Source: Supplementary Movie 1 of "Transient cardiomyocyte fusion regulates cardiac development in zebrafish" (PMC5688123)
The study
The authors use transgenic reporter lines, cell transplantation and live imaging in zebrafish to ask whether cells fuse in living animals, including in the heart, and whether this bears on heart growth and function.

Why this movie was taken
To watch the boundaries between neighbouring heart muscle cells (cardiomyocytes) directly. A live Tg(myl7:MKATE-CAAX);Tg(myl7:H2B-GFP) embryo was filmed from 54 hours post fertilization. Heartbeat was blocked with a tnnt2 morpholino (cardiac troponin T knock-down). Red (mKATE-CAAX) labels cardiomyocyte membranes; green (H2B-GFP) labels cardiomyocyte nuclei; yellow is overlap. Single panel: 3D volume rendering of a 60 µm thick confocal stack, seen from the lumen onto the compact myocardial wall, inside a bounding box with unlabelled ticks. The printed clock (hours:minutes) runs from 00:00 to 14:00 over 43 frames, about 20 min apart; the text says 16 h of imaging. No scale bar is visible in the frames seen. Any numbers or arrows mark cells and borders the authors follow.

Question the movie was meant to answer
How do the membrane borders between neighbouring cardiomyocytes behave over time?

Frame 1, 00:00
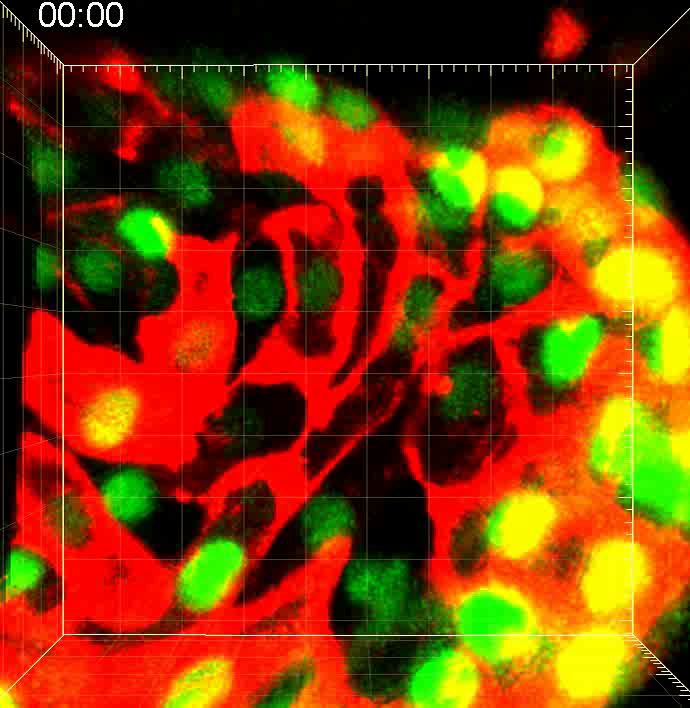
The heart wall at 54 hours is a thin sheet of cardiomyocytes, seen here from the lumen. Normally junctions couple each cell to its neighbours, so force and current cross the sheet while each cytoplasm stays enclosed by its own membrane. In beating hearts, trabeculae begin to form around 60 hours, but non-contractile hearts fail to make them (PMC5477525). Troponin T knock-down makes this heart still enough to film, but removes the beating and flow that normally shape the wall.

The movie asks whether borders between cells persist, rearrange or open. In a fused cell, two nuclei share one compartment.

Most cells here have their own MKATE-CAAX outline and one H2B-GFP nucleus, including a rounded cell toward the heart's edge. Below it, one dark compartment holds two nuclei. A blunt, membrane-rich wedge stands between them but ends well short of the far side, so no complete border separates them. This could be one binucleate cell, from fusion or from a division without cytokinesis, or two cells whose shared membrane lies out of view. A thin, straight border separates this paired compartment from a slender, faintly labelled cell. Farther inward, a strongly labelled territory also contains two nuclei, but its signal saturates and could hide a border.

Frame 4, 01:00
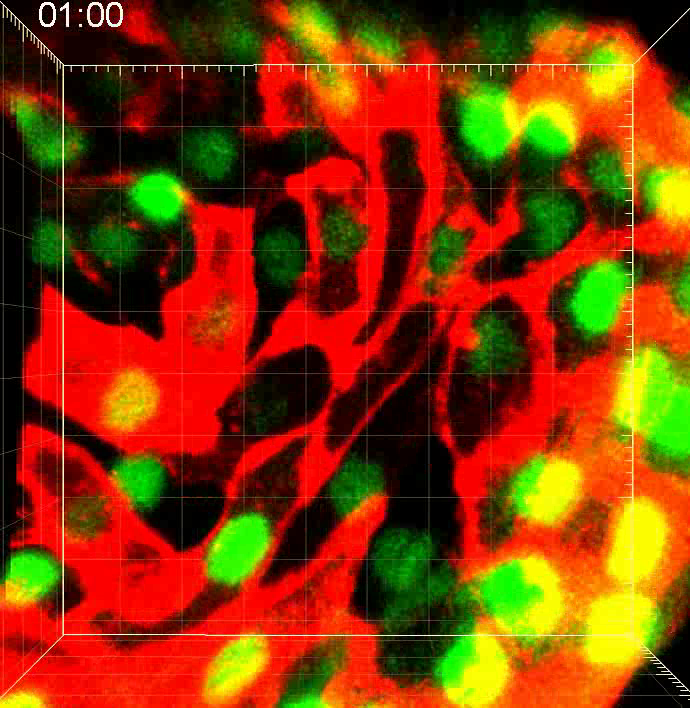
The cardiomyocytes keep their neighbours over this hour: the wall shifts as a unit, with cells and nuclei moving together rather than sliding past each other. This is probably slow drift, growth or bending of the non-beating heart. The paired compartment keeps both its nuclei, and the wedge between them still stops short of the rounded cell above, leaving an opening nearly as wide as a nucleus. The open connection is therefore not a single-frame accident. Its inner arm carries slightly more diffuse MKATE-CAAX signal than its outer lobe, so complete sharing of membrane is not established.

The thin, straight border between this compartment and the slender, faintly labelled cell stays continuous, so those two remain separate. The rounded cell becomes a narrower oval around its single nucleus; cortical tension or a slight tilt of the wall could explain that.

Toward the heart's edge, two bright nuclei lie touching in projection. Membrane between them is hard to follow, but overlap in depth explains this without fusion. No established border has clearly opened.

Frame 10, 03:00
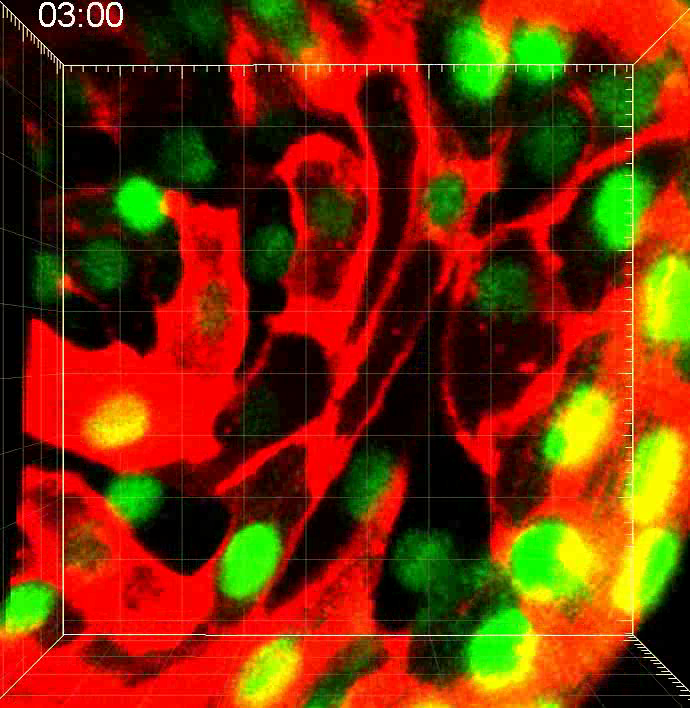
The wall stretches and turns slightly over these two hours, steadily rather than in a jump. Nuclei toward the heart's edge move further than those on the opposite side, while the slender cells lengthen. Without troponin T-driven beating, this probably reflects growth or slow bending, although tilt could contribute. The rounded cell broadens around its single nucleus, so its earlier narrowing was not a lasting trend.

The paired compartment stays open through the turn: the wedge lengthens and narrows, but the opening between its tip and the rounded cell hardly changes, and both nuclei stay on their own sides of it. The rounded cell's own border with this compartment is thin and complete, with short finger-like membrane projections near its nucleus.

The thin border with the slender, faintly labelled cell has become uneven and is dim at its upper end. That could be local thinning, junction remodelling, or a fold leaving the surface we see; a gap is not established.

The two bright nuclei that touched earlier now lie apart, which supports overlap rather than fusion.

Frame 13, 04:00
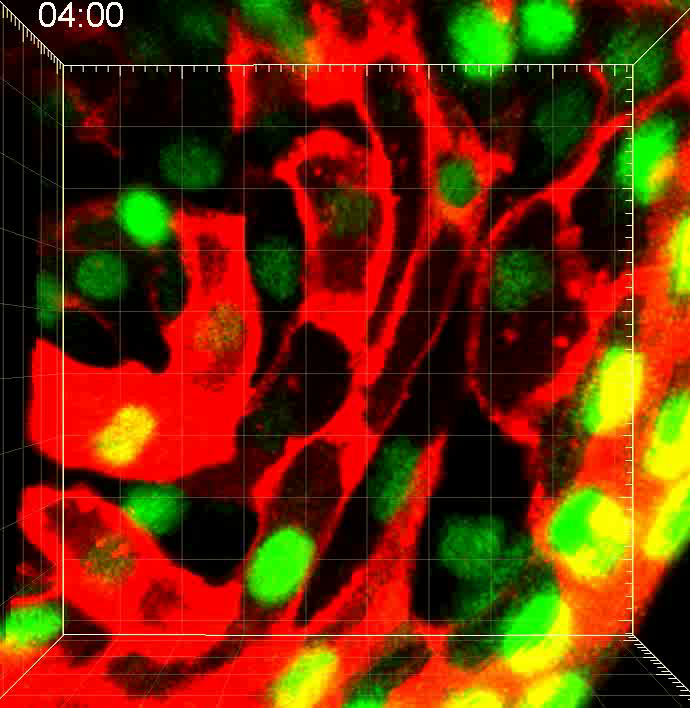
The wall keeps shifting and stretching slowly, while single borders change. In the paired compartment the wedge between the two nuclei sharpens and extends slightly. Its inner nucleus slims along the same axis, so stretch of the wall may be deforming both. The opening beyond the wedge tip is still nearly a nucleus wide, so no complete border yet divides the nuclei. The rounded cell above keeps its border with this compartment.

The thin border between the slender, faintly labelled cell and the paired compartment is continuous at first, then turns faint, most clearly at its lower end, where its link to the thick junction is hard to trace by 04:00. Junction remodelling, local membrane thinning or tilting out of view could each explain this. No nucleus crosses and the faint diffuse signal stays unequal on the two sides.

The rounded cell's finger-like projections near its nucleus give way to a smoother outline. They were therefore transient, probably actin-driven protrusions or folds in the contact. MKATE-CAAX spots within its outline may be internalised membrane or surface folds.

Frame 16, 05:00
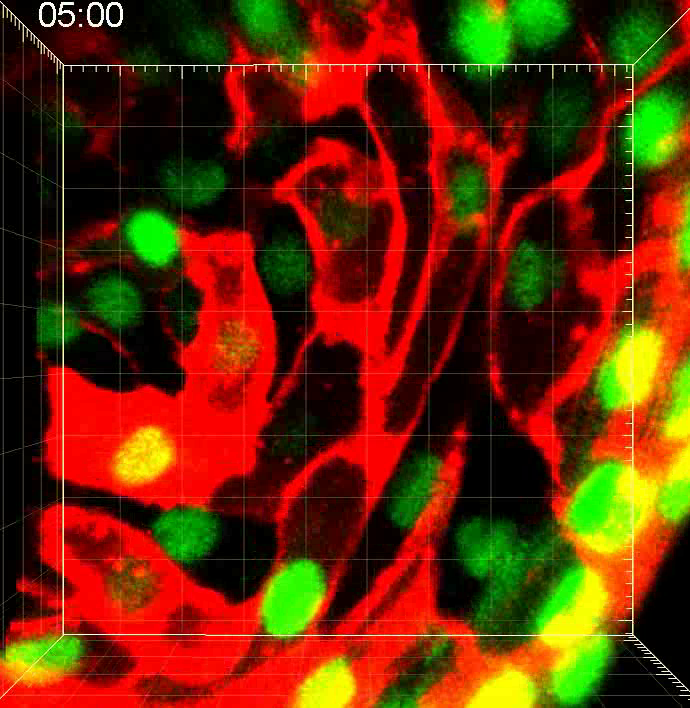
A weakened border is restored while another continues to form. The faint lower part of the border between the slender, faintly labelled cell and the paired compartment thickens and by 04:40 rejoins the thick junction, so those two remain separate. Fusion there should have left a persisting, widening gap. The border either tilted back into view or gained membrane as it was remodelled, and these frames cannot separate the two.

Within the paired compartment, the wedge between the two nuclei becomes a narrower blade, its base resolving into strands around a dark slit. Its tip moves modestly closer to the rounded cell, reducing the opening by roughly a sixth. That could be growth of a new partition or a slanting membrane turning into view. Tilt is plausible because cells across the wall move one way while nuclei at the heart's edge move the opposite way.

The oval cell with the bright nucleus also gains a sharper side border. The dark central compartment becomes taller and more angular while staying enclosed. The rounded cell's border with the paired compartment is thin and patchy on one side, but its nucleus stays inside.

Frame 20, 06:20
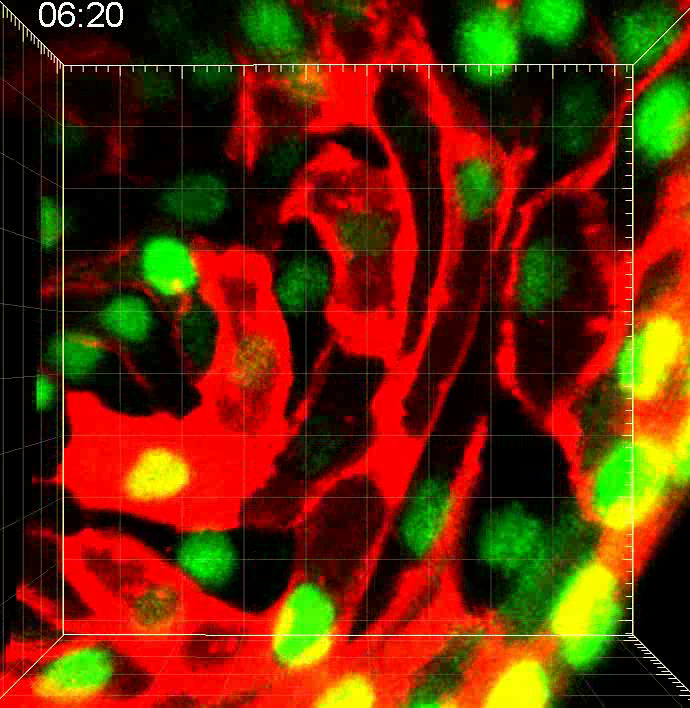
The membrane blade between the two nuclei of the paired compartment keeps lengthening, as a narrow, tapering process pointing at the rounded cell. The remaining opening has shrunk only slightly, so the two sides are still joined in this view. A faint step in diffuse MKATE-CAAX signal runs from the tip toward the rounded cell, darker on the outer side. This may be an unresolved membrane, or a difference in depth.

The border around the oval cell below the central compartment is the least secure of the established ones, so its sharper side at 05:00 did not last. Its side membrane fades from the lower end, leaving a thinner upper border still attached to the thick junction. Thinning, remodelling or an early opening are possible, but the wall is still turning. No nucleus crosses, and the much darker neighbour keeps a sharp edge against the oval cell.

Elsewhere contacts persist: the slender, faintly labelled cell's restored border stays traceable, and the rounded cell's patchy side becomes thick again, giving it a heavier outline. Near its upper side two parallel membranes appear, probably adjoining cell surfaces separating slightly or turning into view.

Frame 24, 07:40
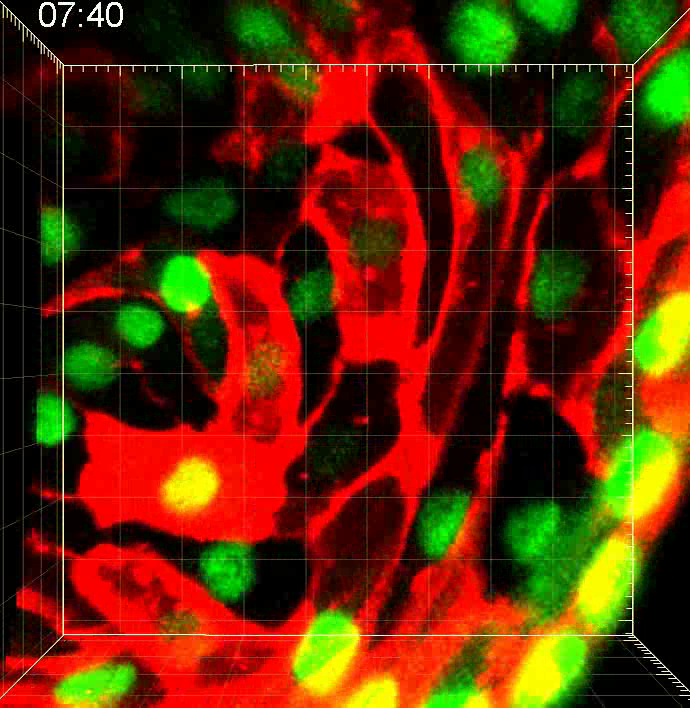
A border is closing between the two nuclei that shared one compartment. The membrane blade reaches upward as a thin, uneven strand almost to the rounded cell's lower corner, and the opening, about two-thirds of a nuclear width at 06:20, is less than half of that by 07:40. The inner part becomes a long slender cell and the outer part an arched one, each with its own nucleus. A growing partition between the two halves of a binucleate cell would look like this; so would a slanting membrane rotating into view.

Meanwhile the rounded cell's border with the inner slender part starts to fail. At 07:00 a small break appears halfway along it, beside the nucleus, while the stretches on either side stay bright.

Other contacts mostly firm up. The central dark compartment's border with the dark cell beside it, patchy at first, becomes continuous by 07:40. The oval cell's upper border thickens and the dim region at its tip shrinks, weakening the case for an opening there. MKATE-CAAX spots inside the central compartment may be internalised membrane or small folds. No nucleus changes compartment.

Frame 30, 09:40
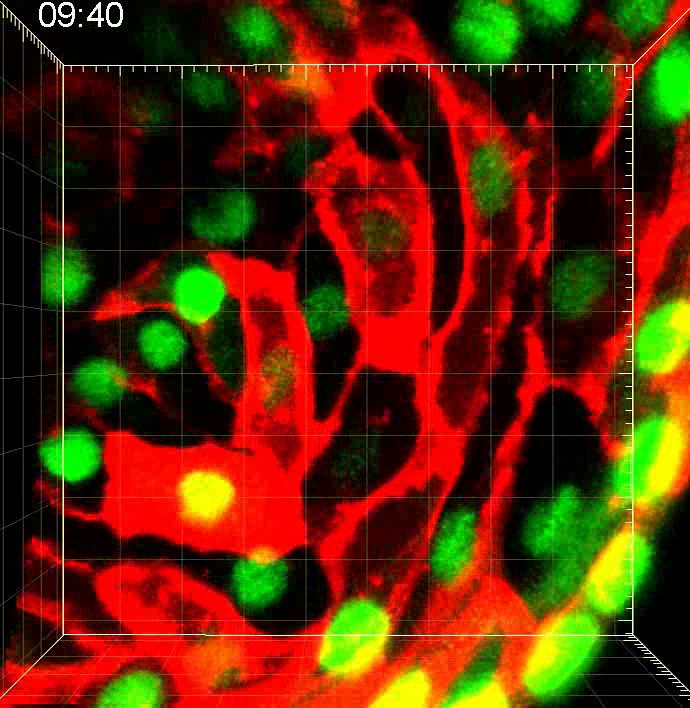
The two nuclei that began in one compartment are now separated by a complete border. The last narrow gap closes by 08:40, when the strand joins the rounded cell's lower corner, and it then thickens and stays closed through 09:40. The inner slender cell and the outer arched cell each keep one nucleus, and the outer one remains darker. The steady approach, contact and thickening favour a real membrane contact being established, although rotation could have helped reveal it.

The neighbouring border changes the opposite way. The rounded cell's side facing the inner slender cell splits into an upper and a lower bright segment, joined at first by a dim bridge, with a clear gap by 09:00 that persists at 09:40. Fusion between these two is possible there; the rounded cell's upper outline also fades, so a tilting membrane is a strong alternative. Both interiors are dark, so mixing would be hard to see.

The membrane above the oval cell thickens and by 09:40 meets the strongly labelled cell, so that doubtful stretch looks sealed. The border between the inner slender cell and the faintly labelled one fades again, but their diffuse signals stay unequal.

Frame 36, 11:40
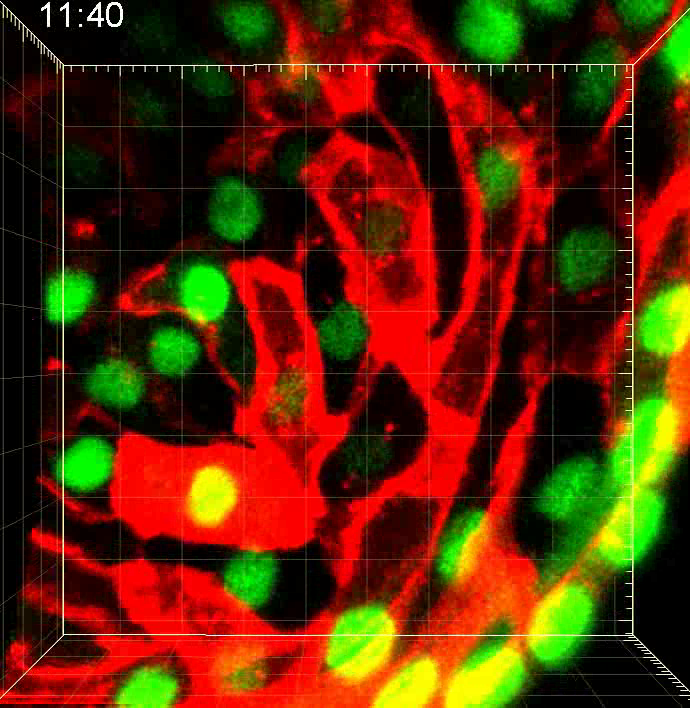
The newly completed border between the inner slender cell and the outer arched cell mostly holds, staying closed to 11:20 with a narrow weak point at its upper tip by 11:40. Both nuclei remain on their own sides, so the separation is not a one-frame effect.

The rounded cell's border with the inner slender cell recovers and then fails more widely. Around 10:00 to 11:00 a thin, beaded line bridges the earlier gap, but from 11:20 the line dims, and by 11:40 most of that side is specks. The slender cell's opposite border, against the faintly labelled cell, strengthens over the same time into a continuous band. Loss on one side and gain on the other, in the same place, argues against general dimming; local membrane disruption or that one membrane tilting away both remain possible. The diffuse signals of the rounded and slender cells do not visibly become equal.

The outer cell's arched top thins and flattens. The central compartment's side border turns thin and patchy by 11:40, each nucleus staying on its own side. A bright MKATE-CAAX spot seen at changing positions in this compartment favours internalised membrane over a fixed fold.

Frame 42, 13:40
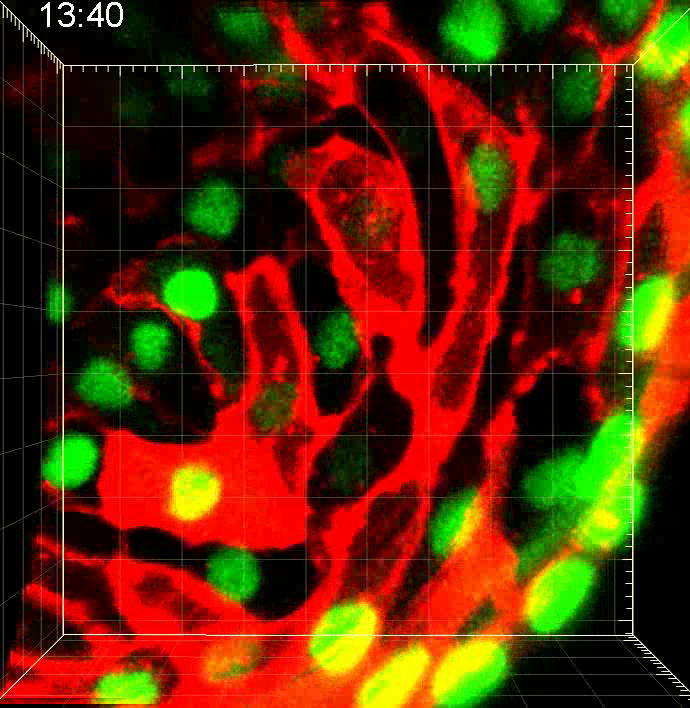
The rounded cell has lost most of the membrane that separated it from the inner slender cell. That side stays as specks and a dim line from 12:20 onward, and by 13:40 only a weak trace has returned. A lasting opening here is a real possibility. The slender cell stays darker than the rounded cell, though, so sharing of their contents is not shown, and a membrane lying askew would look similar.

The border between the slender cell and the outer arched cell wavers but survives. Its contact with the rounded cell's corner thins to a barely visible link from 12:20 to 13:00, then returns at 13:20 as a beaded line running on over the arched top. The two nuclei that began together remain apart. Nuclei at the heart's edge move inward until they overlap the outer cell's nucleus in projection, which supports wall bending or rotation as one cause of these changes.

The central compartment's patchy side border is traceable again by 13:40. Just above it a small dark pocket appears from 13:20, perhaps a cell tip pushing in or membranes separating. The oval cell narrows as its outer side membrane sharpens.

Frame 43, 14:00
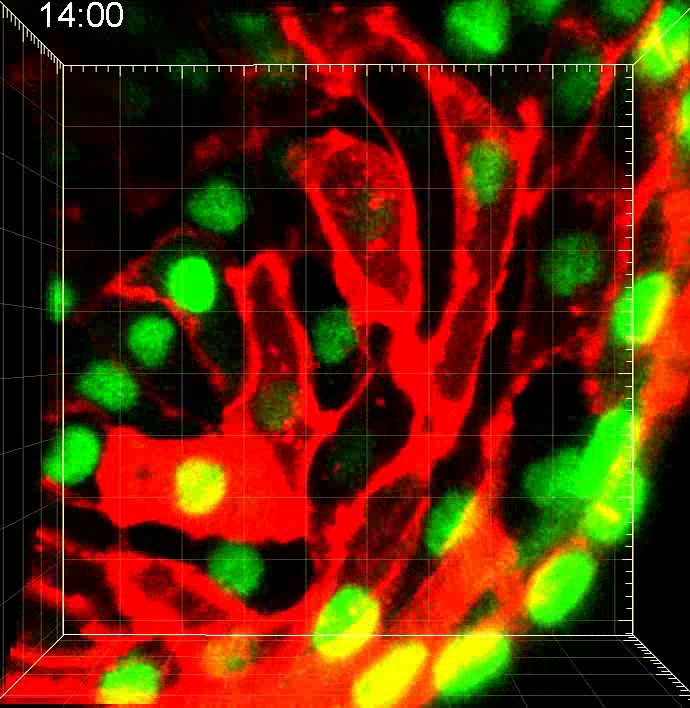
The wall changes little in this last interval, and the central cells keep their neighbours and nuclei. The inner slender cell and the outer arched cell, whose nuclei began in one compartment, are still divided by the wedge membrane and the thin, beaded line continuing from it. The rounded cell's side facing the slender cell is still only a dim trace, so that border has not recovered.

The central compartment's side border remains traceable up to the small dark pocket in the thick junction. The pocket persists, joined to the compartment's tip by a dim neck. This slightly favours a cell tip pushing between neighbours, although local membrane separation remains possible. A distinct MKATE-CAAX spot now lies in the compartment's upper part, consistent with moving internalised membrane. A small dark spot inside the thick junction also resembles a fainter one at 12:20; it could be a gap between membranes or flicker.

Over 14 hours, one border appeared between two nuclei while a neighbouring one was largely lost. No nucleus visibly changed compartment, and unequal MKATE-CAAX signals did not visibly equalise. Confirming fusion would require a marker showing cytoplasm passing between cells.

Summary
Cardiomyocytes form a thin wall in which junctions normally couple neighbours while each keeps its own membrane. Troponin T knock-down stopped contraction, yet this wall kept stretching, turning and changing its borders. The main event is toward the heart's edge. At 00:00 two nuclei lie in one dark compartment, with only a short membrane wedge between them. The wedge lengthens, its opening narrows most from 06:20, and by 08:40 it reaches the rounded cell above and completes a border. That border weakens at its tip near 12:20–13:00 and is restored by 13:20, leaving an inner slender and an outer arched cell with one nucleus each. Next to it the opposite occurs: the rounded cell's border with the slender cell is complete at 06:20, breaks midway from 07:00, is briefly bridged at 10:00–11:00, and is specks or a dim trace from 11:40 to 14:00, at roughly a quarter of its 07:40 brightness at the end. Other borders fluctuated and returned: the slender, faintly labelled cell's (faint near 04:00 and 09:40), the oval cell's (06:20–09:40) and the central compartment's (11:40–13:40).

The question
The movie answers this in large part. Borders between cardiomyocytes are dynamic: one is established over about nine hours between two nuclei that began in one compartment, a neighbouring one is disrupted and does not recover by 14:00, and several thin and return within one to a few hours. This fits a cell that starts binucleate and partitions, then loses its boundary with another neighbour. It does not prove fusion. The wall turns, so a membrane may enter or leave the surface shown; the two nuclei could share a compartment through earlier fusion or through division without cytokinesis; and a faint difference in diffuse MKATE-CAAX between the two sides existed before the border closed. Against general dimming, the slender cell's other border strengthened as the rounded cell's faded. No nucleus visibly crosses, and a membrane marker does not report transfer of cytoplasm.

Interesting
1. A second pair of nuclei lies in the strongly labelled territory beside the central compartment. It looks undivided at 00:00; a dark cleft cuts in at its inner corner by 09:40, and by 11:40–14:00 its upper part is a narrow outlined cell above a still-filled lower part. It may also be a binucleate cell dividing into two. Confidence is low, because saturation could have hidden a border from the start. Re-imaging below saturation, with optical sections between the nuclei, would test this. A trabecular move is less likely, since non-contractile hearts fail to trabeculate (PMC5477525).

2. The border forming between the paired nuclei and the one breaking beside it overlap in time (07:00–09:00) and meet at the rounded cell's lower corner. Membrane or junction material might be redistributed from one to the other. Confidence is low, since rotation could reveal one and hide the other. Photoconverting membrane at the failing border, with a cytoplasmic dye exchange test, would separate these.

3. MKATE-CAAX spots shift inside the central compartment (07:40–14:00). They could be endocytosed membrane from borders being remodelled. Confidence is moderate that they move, low that they are endosomes. Rab5 or Rab11 reporters, faster imaging and mosaic dynamin inhibition could test this.

